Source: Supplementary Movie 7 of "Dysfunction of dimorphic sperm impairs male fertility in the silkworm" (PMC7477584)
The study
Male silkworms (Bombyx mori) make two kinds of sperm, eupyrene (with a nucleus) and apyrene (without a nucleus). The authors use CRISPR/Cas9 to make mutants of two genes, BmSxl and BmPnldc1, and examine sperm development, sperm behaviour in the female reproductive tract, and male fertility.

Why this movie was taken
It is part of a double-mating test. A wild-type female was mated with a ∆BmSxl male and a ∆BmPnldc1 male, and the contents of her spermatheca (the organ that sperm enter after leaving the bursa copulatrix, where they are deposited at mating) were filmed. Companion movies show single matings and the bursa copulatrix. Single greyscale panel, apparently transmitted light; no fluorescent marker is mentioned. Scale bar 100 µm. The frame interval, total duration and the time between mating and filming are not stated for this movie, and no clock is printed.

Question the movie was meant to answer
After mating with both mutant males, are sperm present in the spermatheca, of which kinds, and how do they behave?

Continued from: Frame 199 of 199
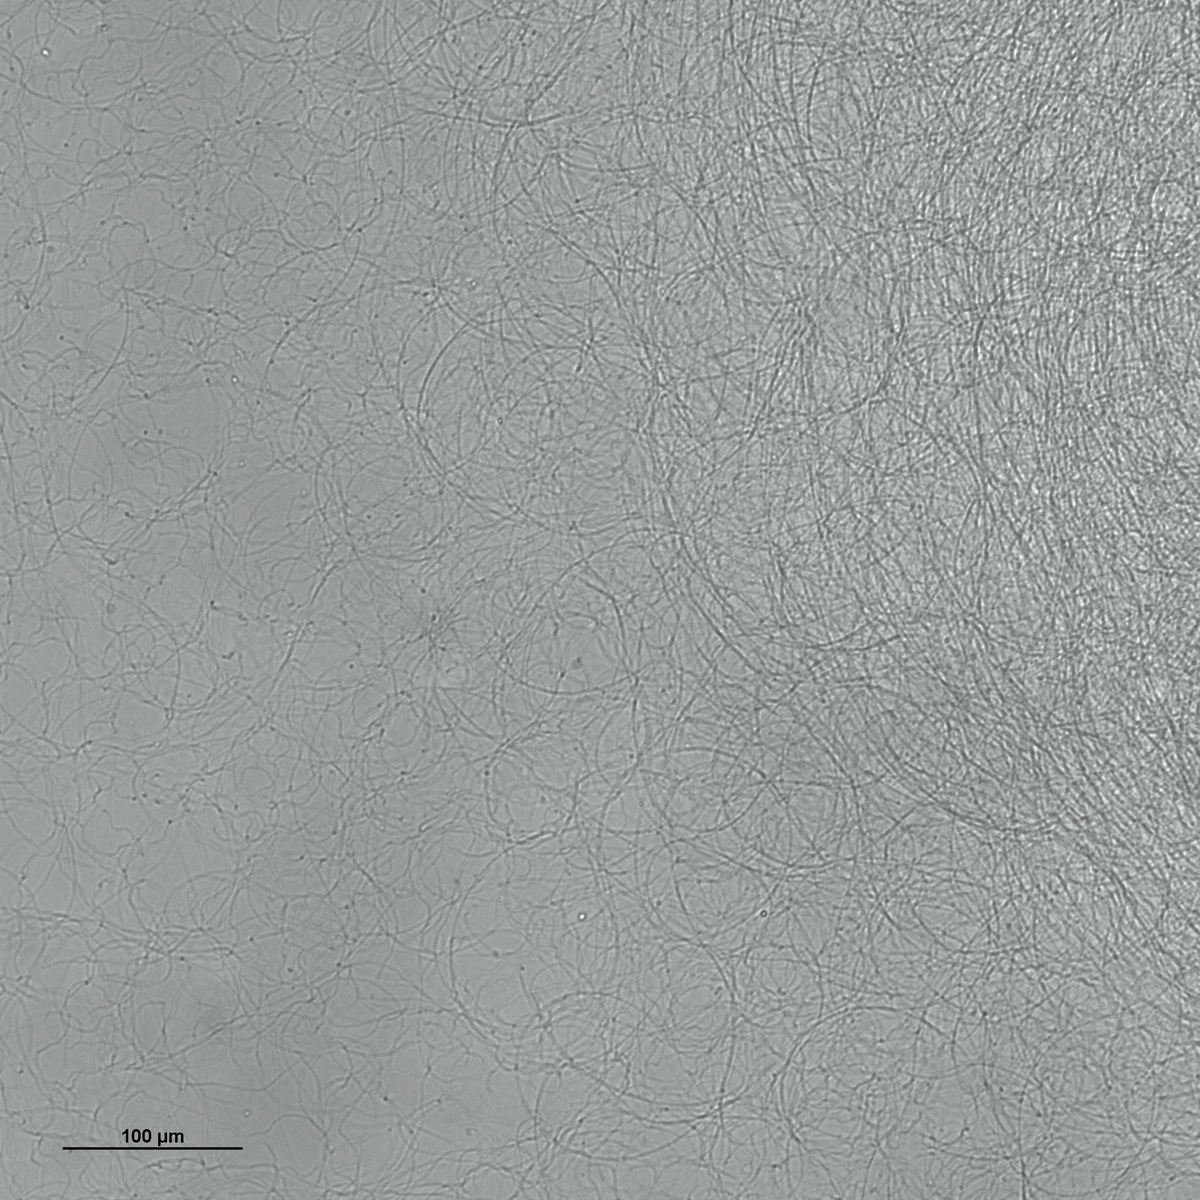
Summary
Silkworm fertilization needs nucleated eupyrene sperm, and in other work these depend on anucleate apyrene partners to reach the spermatheca. Loss of Sxl removes working apyrene sperm and leaves eupyrene sperm behind in the bursa [PMC10926456]; loss of Pnldc1 keeps eupyrene bundles in the testis [PMC8970482]. Each male may therefore supply what the other lacks.

Here, the spermathecal contents hold abundant individual sperm, with no obvious intact bundles (frame 1). Long smooth arcs and loops lie among finer, wavy, often dot-ended threads. At least some cells are motile: loose flagella keep bending and re-crossing, and one free tip advanced about 12 µm (frames 66–88) beside threads that stayed put. Dynein, fuelled by ATP, is the likely motor. Movement falls with crowding. Sparse sperm were almost wholly rearranged by frame 199, the mat's border partly, and the deep mat hardly at all. Broad loops, stars and the tuft persisted throughout, while fine threads turned over; a small figure-eight coil slowly unwound between about frames 84 and 150. Motility showed no clear rise or fall. The frame interval is unknown and about half the frames repeat the one before, so neither duration nor beat rate is known.

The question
The movie answers partly. Sperm are clearly present in the spermatheca, and at least some flex and slide locally without collective progress (compare frames 1, 37, 96, 150 and 199). The still, deep mat may hold trapped, quiescent or dead cells.

Which kinds are present is suggested, not proven. The wavy threads resemble those after a ∆BmPnldc1 mating alone, where only apyrene sperm are expected. The smooth arcs and loops resemble the wild-type spermatheca: gently curved segments make up about 32–43% of those measured here and 33–52% in wild type, but only 7–18% after ∆BmPnldc1 alone. Apyrene sperm alone therefore explain this field less well than a mixture, which would mean that eupyrene sperm from the ∆BmSxl male were helped to the spermatheca. One field per mating was compared, with different crowding. The dark dots are not nuclei markers, as the ∆BmPnldc1 mating shows them too. DNA staining or fertilized eggs would settle it.

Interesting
First, the two thread forms may let sperm types be told apart without stain. Eupyrene sperm are the longer type in moths [PMC10926456], so long smooth arcs fit them. Confidence is moderate; DNA dye on the same field would test it.

Second, the tuft, stars and loops last from frame 1 to 199 while fine threads around them change. The wild-type companion also keeps its stars and loops, so this is probably ordinary behaviour of spread sperm and not a mutant defect. Cells may stick by their ends, hook around one another or share a natural curvature. Persistence is clear; the cause is not. Non-stick chambers and sparse labelling would separate these.

Third, two small particles among the sperm end a few micrometres from where they began, whereas another stays put. Flagella may push material weakly without collective transport, but slow drift or varying adhesion is possible, so confidence is low. Tracer beads with and without a dynein inhibitor would test it.

